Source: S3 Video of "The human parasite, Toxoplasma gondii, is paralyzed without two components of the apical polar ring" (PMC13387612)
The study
The authors identify proteins of the apical polar ring, an annulus at the front end of this single-celled parasite into which the minus ends of its cortical microtubules are embedded. They delete these proteins singly or in pairs and test growth, movement, actin behaviour and secretion.

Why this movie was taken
It is one of three matching movies comparing the actin reporter in different lines. This one shows the Δapr2 knockout (label "apr2 KO"), lacking the ring protein APR2. Parasites inside cultured host cells transiently express actin-Cb-mE, an mEmerald-tagged actin nanobody that preferentially associates with F-actin. They are treated with 5 µM A23187, a calcium ionophore that raises calcium in the parasite cytoplasm; the exact moment of addition is not stated. Left panel: actin-Cb-mE fluorescence in grey. Right panel: the same field, fluorescence in green over the transmitted-light (DIC) image. Clock in min:s, 00:00 to 02:16, 38 frames. No scale bar is given.

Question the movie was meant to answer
How is the actin reporter distributed in these parasites over time after ionophore treatment, and how do the parasites behave?

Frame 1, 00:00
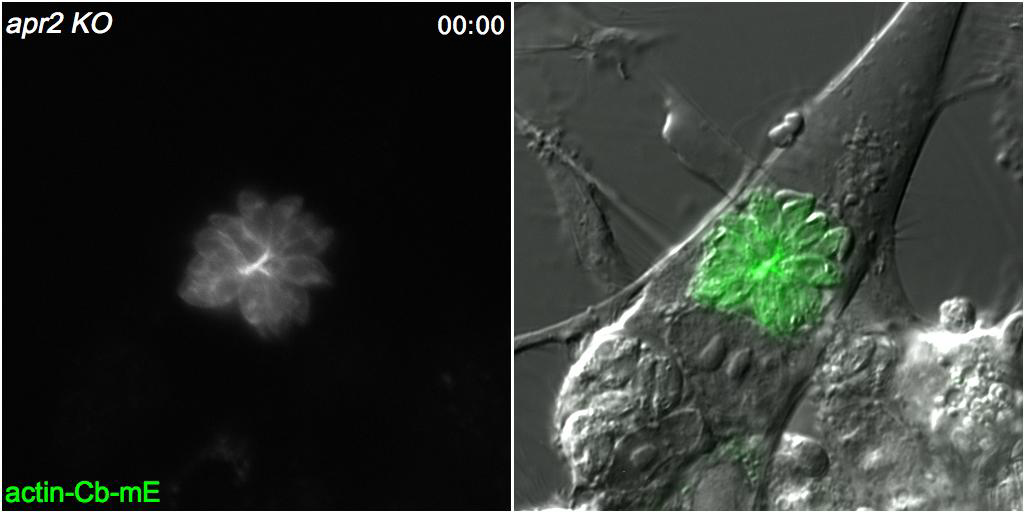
Toxoplasma parasites are resting, after repeated division, inside a host fibroblast-like cell, within a parasitophorous vacuole where they form a rosette: tapered apical ends face outward and basal ends meet at the centre. In earlier work, an F-actin network was found to link such sisters through a shared residual body [PMC5375643]. The reporter fits that here, because actin-Cb-mE is brightest in a short, branched structure at the hub, with weaker signal through each cell body. Some of that weaker signal is probably unbound nanobody, so it cannot all be read as filaments.

In normal parasites, rising calcium triggers microneme secretion, extends the conoid through the apical polar ring and activates motility. The formin FRM1 assembles actin at the apical tip, myosin H carries it along the conoid, and myosin A takes over at the apical polar ring and drives it rearward beneath the plasma membrane, so F-actin collects at the base [PMC6372287]. The ionophore imposes that calcium rise. The test is whether parasites lacking a protein of that ring still redistribute actin and egress.

For now the vacuole is intact and the rosette ordered. No parasite has left, and neither the outer tips nor the individual bases show a distinct actin cap. The host cell is still spread, so any calcium response has not yet produced visible egress.

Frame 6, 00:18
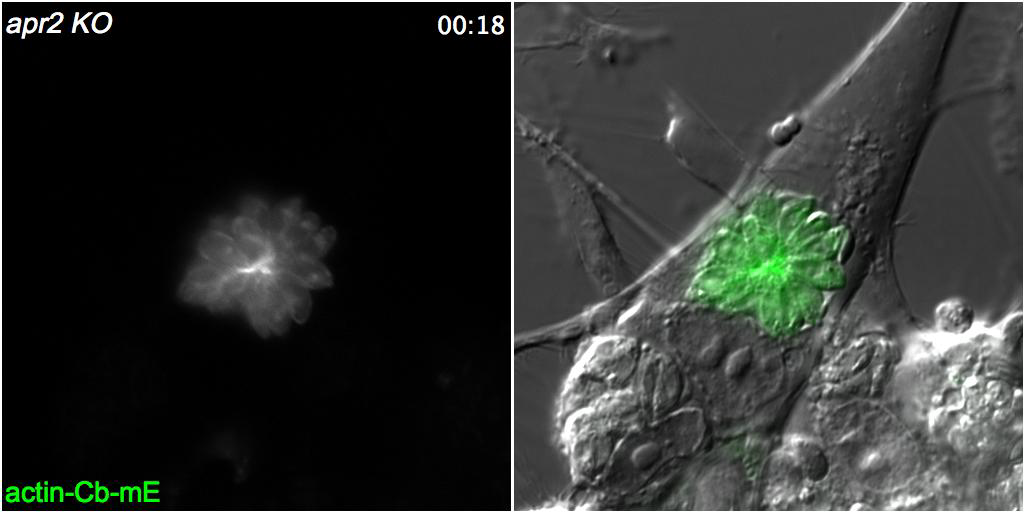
The parasites remain in the pre-egress state: over these 18 seconds the rosette stays closed, the sisters stay joined at their bases, and none glides or breaks the vacuole. Actin-Cb-mE is still concentrated at the shared hub, so the network linking the sisters has not visibly come apart. The hub's branches look a little different and some cell outlines are crisper, but the host's edges and fibres also change sharpness, so a small focus shift explains this as well as actin remodelling does.

No parasite has built a lasting actin cap at its apical tip or its own base. Either calcium has not yet risen enough, or early steps such as microneme secretion are under way, which this reporter cannot show. With the addition time unknown, this quiet period cannot be called a delay caused by losing APR2.

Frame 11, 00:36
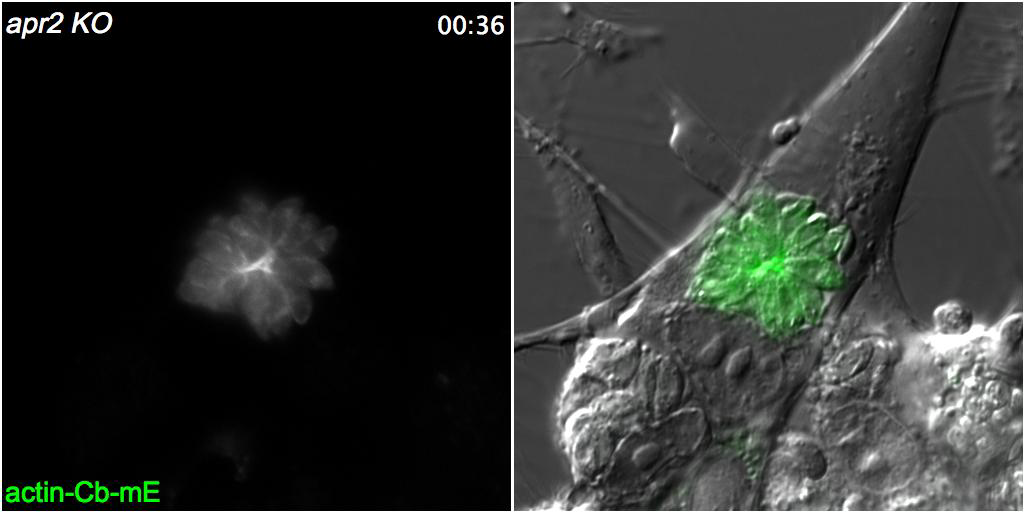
The parasites are still held in the pre-egress state. From 00:18 to 00:36 the sisters stay joined at their bases, the vacuole keeps its outline, and no cell glides, twists or leaves. Actin-Cb-mE remains strongest at the shared hub, with thin strands running outward along or between the cell bodies, so the linking network persists. Its branches look sharper at 00:36, but they sharpen and blur repeatedly along with the host's granules, so focus changes explain this better than filament assembly. No lasting accumulation has formed at an apical tip or an individual base.

The neighbouring rounded compartments, which probably hold parasites with little or no reporter, also stay quiet. This weakly argues against the nanobody, which can itself stabilise F-actin, being the only reason for the stillness. More likely the ionophore has not yet triggered motility, or was added only recently; an effect of losing APR2 remains untested.

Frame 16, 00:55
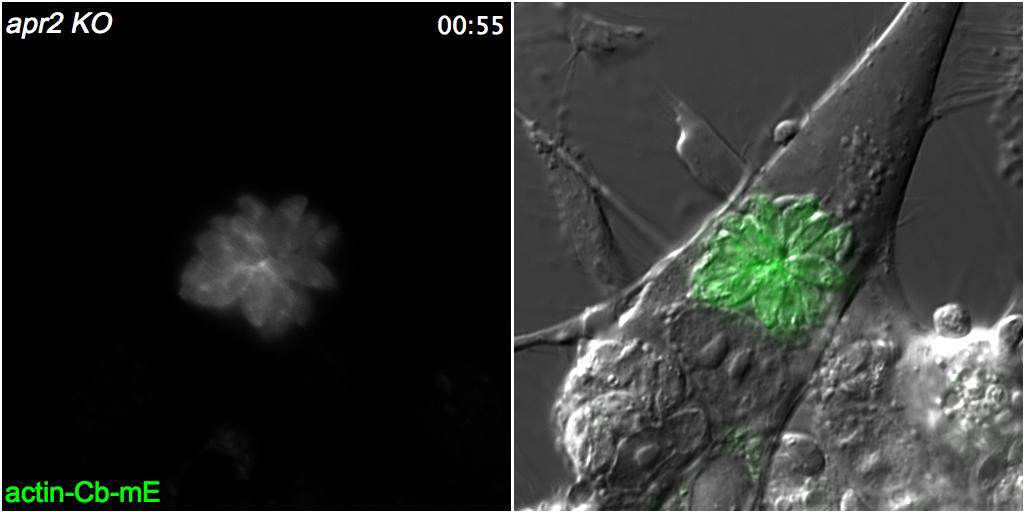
The parasites still have not egressed, but the actin network joining them has begun to come apart. Actin-Cb-mE holds its branched shape at the hub until about 00:44–00:48, then loses roughly a third of its peak brightness by 00:55, leaving a smaller, weaker spot. The strands running outward also become less distinct, while the average signal through the cell bodies hardly falls, so bleaching does not explain the change.

In earlier work on normal parasites, calcium ionophore collapsed this intravacuolar network within 10–60 seconds, before motility began [PMC5375643], and filament loss would release nanobody into a diffuse pool. The same step seems to be starting here without APR2. The sisters' outlines stay equally sharp while the hub fades, which argues against focus as the whole cause, although a neighbouring compartment does blur and a small shift may contribute.

The sisters keep their places in the rosette, with no gliding and no lasting actin cap at a tip or individual base. The actin change therefore precedes visible motility.

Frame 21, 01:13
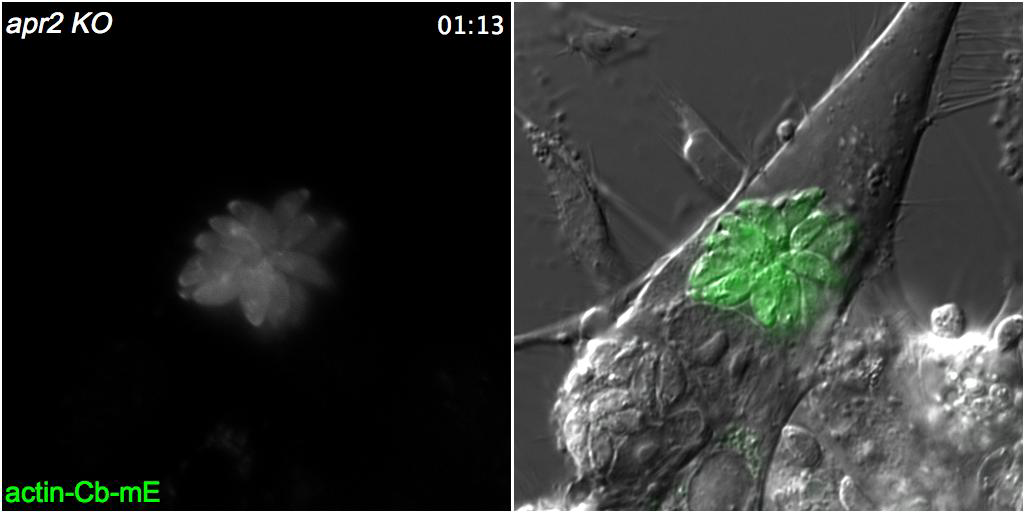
The parasites now appear to be shifting their actin from the shared network toward their own apical ends. The hub is still a small bright spot at 00:59, weakens by about 01:02, and by 01:13 has lost about half of its earlier brightness, leaving a nearly even actin-Cb-mE signal through the cell bodies. The loss lasts while the cell outlines, including the inner ends that meet at the hub, stay crisp, so network breakdown is a better explanation than focus.

From about 01:06–01:10 several outer tips become brighter, first in parasites at the rosette's edge and then in others. This would fit calcium-activated FRM1 assembling filaments at the apical tip, so loss of APR2 probably does not abolish that step. The caps are still faint, but they strengthen from frame to frame.

No parasite shows a basal actin cap or glides away, and the rosette remains closed. In normal parasites, basal accumulation begins shortly before egress and even before movement [PMC6372287], so its absence is worth following, but it is too early to call rearward transport blocked.

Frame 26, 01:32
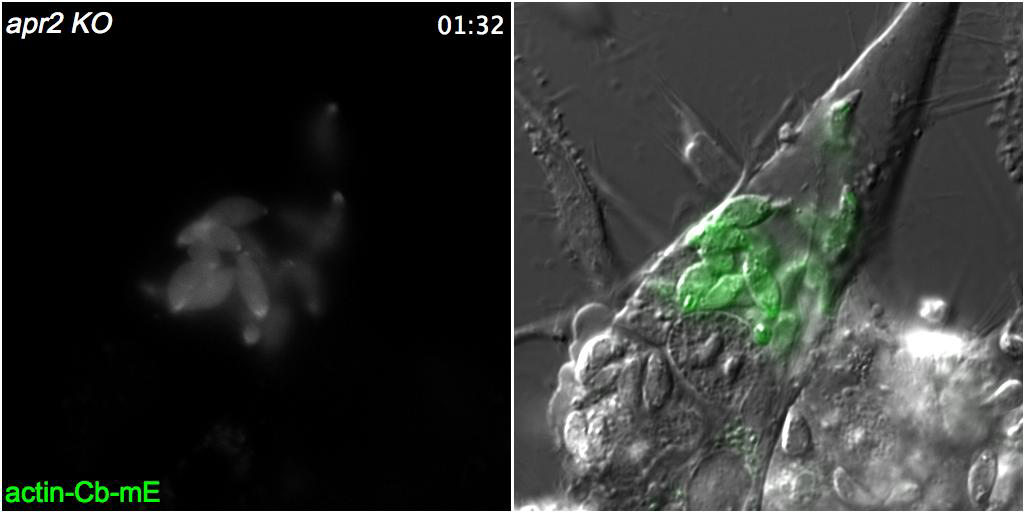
The parasites have switched from waiting to active movement, so losing APR2 does not prevent calcium-triggered motility here. Until 01:24 the rosette stays closed while actin-Cb-mE brightens at most visible outer, apical tips, strengthening the case for actin assembly there, probably by FRM1. By 01:28 the sisters separate and the vacuole loses its order; by 01:32 one parasite has moved well along the host's process and others have turned or spread apart. This dispersal makes real disconnection of the shared network more likely still.

The farthest parasite and one behind it carry a bright spot at the tapered end facing their travel, so this end is apical and actin remains there even as they move. Much smaller spots appear at the inner, basal ends of a few sisters at 01:28–01:32; they could be the first filaments carried rearward or remnants of the old hub. In normal parasites, actin gathers at the base just before or as they leave [PMC6372287; PMC9436145], so this strong apical bias suggests slow or inefficient rearward transport.

Unlabelled parasites rearrange too: one neighbour turns in place by 01:24, before the rosette opens, so the nanobody is not needed for the response. The vacuole has probably ruptured, but exit from the host cell is not yet certain.

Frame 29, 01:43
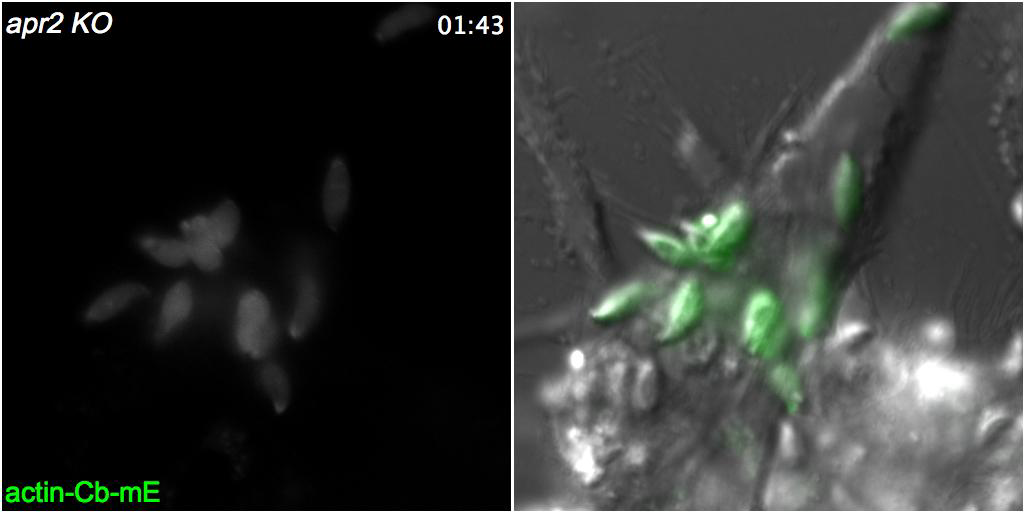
The sisters are now scattering outward as individually motile cells, so parasites lacking APR2 can disrupt the rosette and disperse. The leading parasite glides steadily to the far end of the host's process, covering more than half a body length in each interval of about 3.7 seconds, while others radiate to the sides and toward the cell body. Movement is uneven: the second parasite advances until 01:39, then slows sharply. By 01:43 one parasite's end projects past the host's earlier margin, suggesting exit, although a focus change blurs that boundary.

The actin pattern differs between parasites. Several keep an actin-Cb-mE spot at their outward, presumably apical tip, including the one pointing into the host body. The leader, whose tapered apical end faces forward, instead carries a compact bright spot at its trailing, basal end at 01:39, still detectable at 01:43. The second parasite loses its tip spot by 01:39 and shows a faint one at its rear, and small inner-end spots mark a few sisters. Some rearward delivery therefore probably occurs without APR2, and the fastest cell shows it best, though a retained remnant of the old basal network is also possible.

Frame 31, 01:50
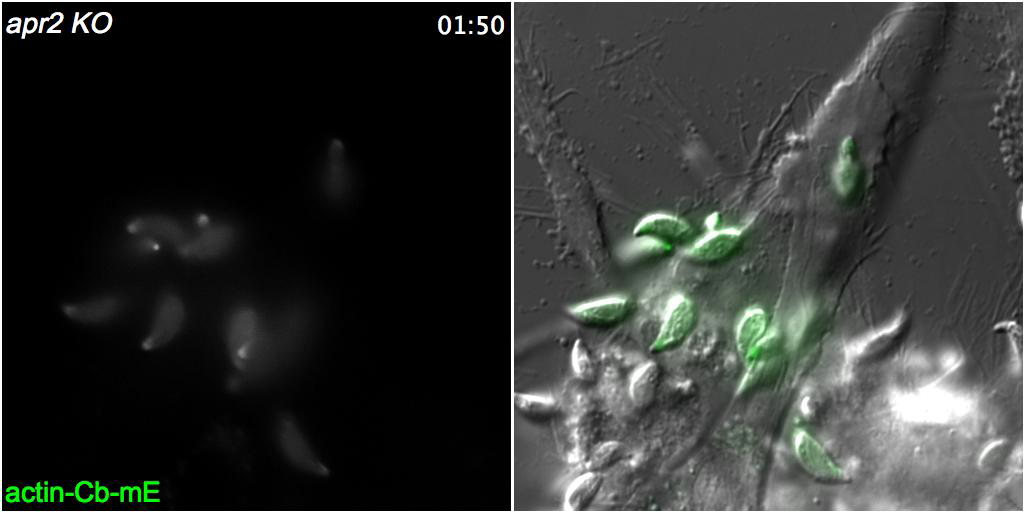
The parasites are continuing to disperse, and in most of those in focus their actin stays mainly at the front. The leader leaves the field by 01:47, while the lowest parasite advances nearly a body length across the host with an actin-Cb-mE spot on its leading tip. The leftmost parasite and its neighbour also keep spots at their outward ends. Sharper focus helps reveal these spots, but they recur in cells that are travelling. In earlier work, calcium ionophore produced basal accumulation of this same reporter in all wild-type parasites scored [PMC9436145], so the frontal bias suggests that, without APR2, filaments are still made apically but delivered rearward late or inefficiently.

The second parasite shows its front spot again, so its loss at 01:39 was temporary or due to focus. It creeps forward with a narrow waist just behind its tip, probably squeezing through a host membrane.

The host's process has begun to retract, leaving thin fibres along its former margin, although a focus shift toward the substrate hides exactly when this started.

A small, round, reporter-positive shape between the upper parasites is most likely the end of a parasite seen nearly end-on. Parasites without visible reporter are also spreading from neighbouring compartments, so the ionophore response is general and does not depend on the nanobody.

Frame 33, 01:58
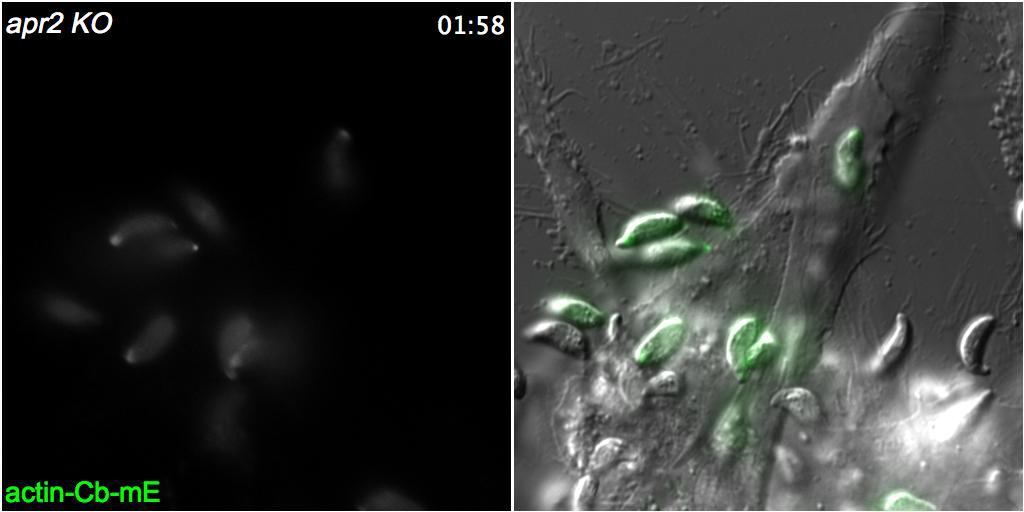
The parasites keep dispersing unevenly, with actin still mainly at the front of moving cells. The lowest parasite glides on and is leaving the field by 01:58, with a weak actin-Cb-mE spot still on its leading tip at 01:54. Another slides out from beneath the central pair, but its signal is too blurred to show where its filaments lie. The one in the host process still creeps forward behind its frontal spot, by roughly a sixth of a body length since 01:50, while its waist slides back from just behind the tip to about mid-body. A cell threading itself through a tight opening would look like this, so a physical barrier, probably host membrane, explains its slowness better than a failed motor, although weak adhesion or rearward transport could add to it.

Two of the upper three parasites carry spots at opposite-facing ends, probably because the cells themselves point in different directions. The third, seen end-on before, lengthens into a tapered cell by 01:54 and lies down as a crescent by 01:58. The leftmost parasite pivots and loses its spot, but it also blurs, and no clear basal cap replaces it. Unlabelled neighbours also turn and spread, so the response remains general.

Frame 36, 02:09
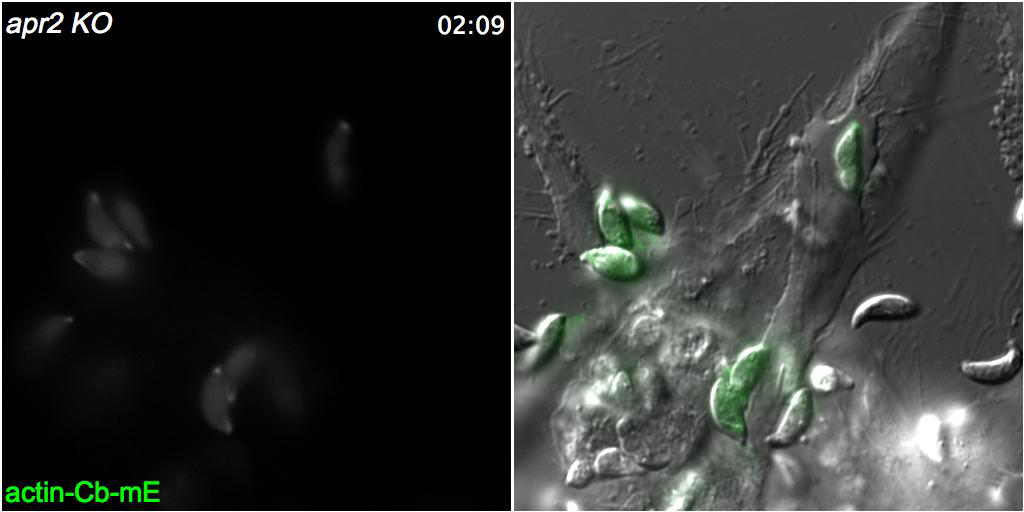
The parasites are now mostly turning in place rather than travelling, and the actin pattern is less one-sided. The upper three swing around one another and regroup, and two unlabelled crescents beyond the host's margin rotate as well. Their motors are probably still working, with force spent on turning and pivoting.

Weak actin-Cb-mE spots now appear at both ends of at least one upper parasite and the lower central cell, so some filaments probably now reach the base without APR2. Touching neighbours could supply some of these spots, and movement between the two exposures offsets reporter from cell outline. The leftmost parasite draws away with its spot on the trailing end: either basal actin, or an apical tip on a cell that has turned around. The frontal bias of the dispersal phase is therefore weakening.

The parasite in the host process creeps on until 02:05 and then stops with its frontal spot still present and its waist now about two-thirds of the way back, so most of its body has probably passed the constriction. The host process around it keeps narrowing. The parasite over the host body shrinks to a bright point by 02:05, then is lost, perhaps tipping upright or leaving focus.

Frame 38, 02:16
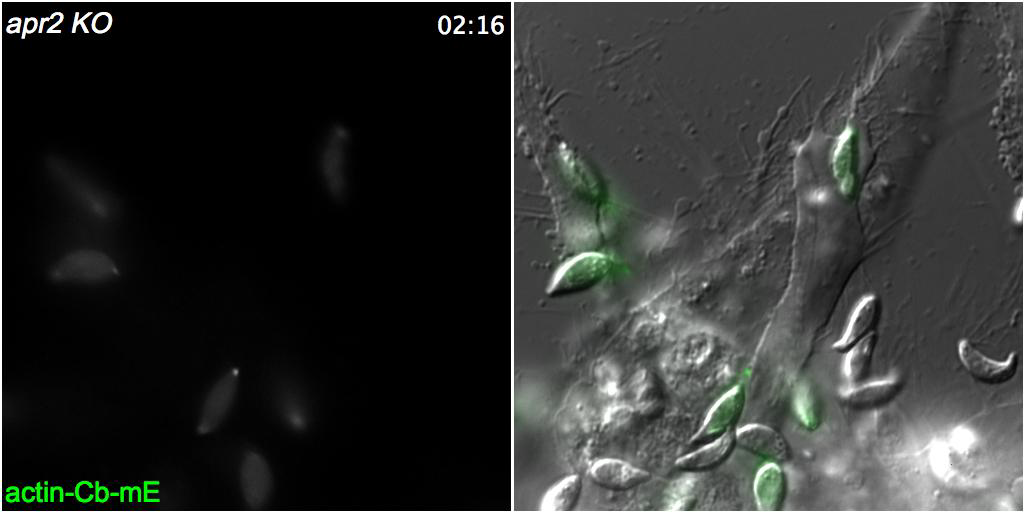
The parasites have resumed travel in several places, and their actin now looks more basal than before. One of the central pair slides along the host margin with its brightest actin-Cb-mE spot on the trailing end and a weak one at the front. Its former partner moves away from it, also with a trailing spot at 02:12. The lowest of the upper three shifts outward, its sharper spot now behind it, and the leftmost leaves the field away from the end that carried its spot. In several of these cells the outline has moved ahead of the reporter spot between the two exposures, which supports the spot being at the rear. This agreement suggests that some filaments reach the base without APR2. Backward sliding with apical spots, or earlier basal remnants, cannot be excluded.

The sequence, frontal spots during most early dispersal and more trailing spots about 40 seconds later, fits rearward transport that is delayed or uneven rather than absent. The parasite in the host process makes no further headway, with its waist far back, while the host process goes on retracting around it. Unlabelled parasites keep emerging and turning, so the response remains general. Overall, the knockout still responds, disperses and moves; one field cannot show how much slower its actin flux is.

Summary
Toxoplasma sisters share an F-actin network at their joined basal ends. In normal parasites, rising calcium dismantles this network and activates formin-driven assembly at the apical tip; myosin H and then myosin A, which takes over at the apical polar ring, move filaments rearward, powering exit [PMC6372287]. Here, Δapr2 parasites hold a closed rosette with actin-Cb-mE concentrated at the shared hub until about 00:44–00:48. The hub then fades to about half its brightness by 01:13 while the cells stay sharp, so the network has probably broken down. Apical spots appear from about 01:06–01:10 and strengthen by 01:24, while the sisters are still in place. The rosette breaks up at 01:28, and by 01:32 parasites are moving through the host, several with a bright spot at the leading end and a few with much smaller basal spots. They disperse unevenly until about 01:58: some glide out of the field, while one threads slowly through a constriction in the host process. Several then turn in place until 02:09. By 02:16 travel resumes, and some parasites carry their brighter spot behind them. Unlabelled neighbours also egress, so the response does not require the nanobody.

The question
The movie largely answers this. Reporter moves from the shared hub (00:00) to a more even signal (01:13), then to discrete spots at cell ends: mainly outward or leading tips at 01:24–01:58, with a trailing spot in the fast leader at 01:39; both ends of some cells near 02:09; and trailing ends of some moving cells at 02:12–02:16. Behaviour is clear: without APR2, parasites still leave the rosette, move and egress (01:28 onward). The matched parental movie differs in pattern: its reporter gathers into bright spots at the bases before the rosette opens, and leaving parasites carry spots mainly at inward-facing, trailing ends. Earlier work found basal reporter in all wild-type parasites scored after ionophore [PMC9436145]. The double knockout (kinesinA and APR9) goes further: it builds spots, many at outer tips, but stays in its vacuole for over six minutes. Loss of APR2 therefore probably delays or weakens rearward actin delivery without abolishing it. With one field per line, late polarity inferred from travel direction and an unknown ionophore time, the size of the delay cannot be judged.

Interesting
1. Apical spots appear about 20 seconds before the rosette breaks up, with little basal actin, so tip assembly and rearward delivery seem to be uncoupled in time. This would fit a faulty hand-over to myosin A at the apical polar ring, but that is a guess. High confidence in the order, moderate in the meaning. Image a calcium sensor and actin-Cb-mE in three dimensions across many vacuoles of each line, and test myosin A placement.

2. The parasite in the host process slows sharply at 01:39, then creeps about two-thirds of a body length by 02:05 while a waist moves from behind its tip to two-thirds of the way back. It is probably squeezing through host membrane rather than having a stalled motor. High confidence in the moving waist, moderate in the cause. Label host membrane and a parasite polarity marker, and compare passage times between lines.

3. The host cell changes as parasites leave: from 01:47 its process has fine fibres along its former margin, and it narrows further by 02:16, suggesting retraction. High confidence in the shape change, low in its cause: membrane damage and calcium entry, lost adhesion, or the ionophore itself. Add a membrane-impermeant dye and host calcium sensor, and treat uninfected cells with A23187.

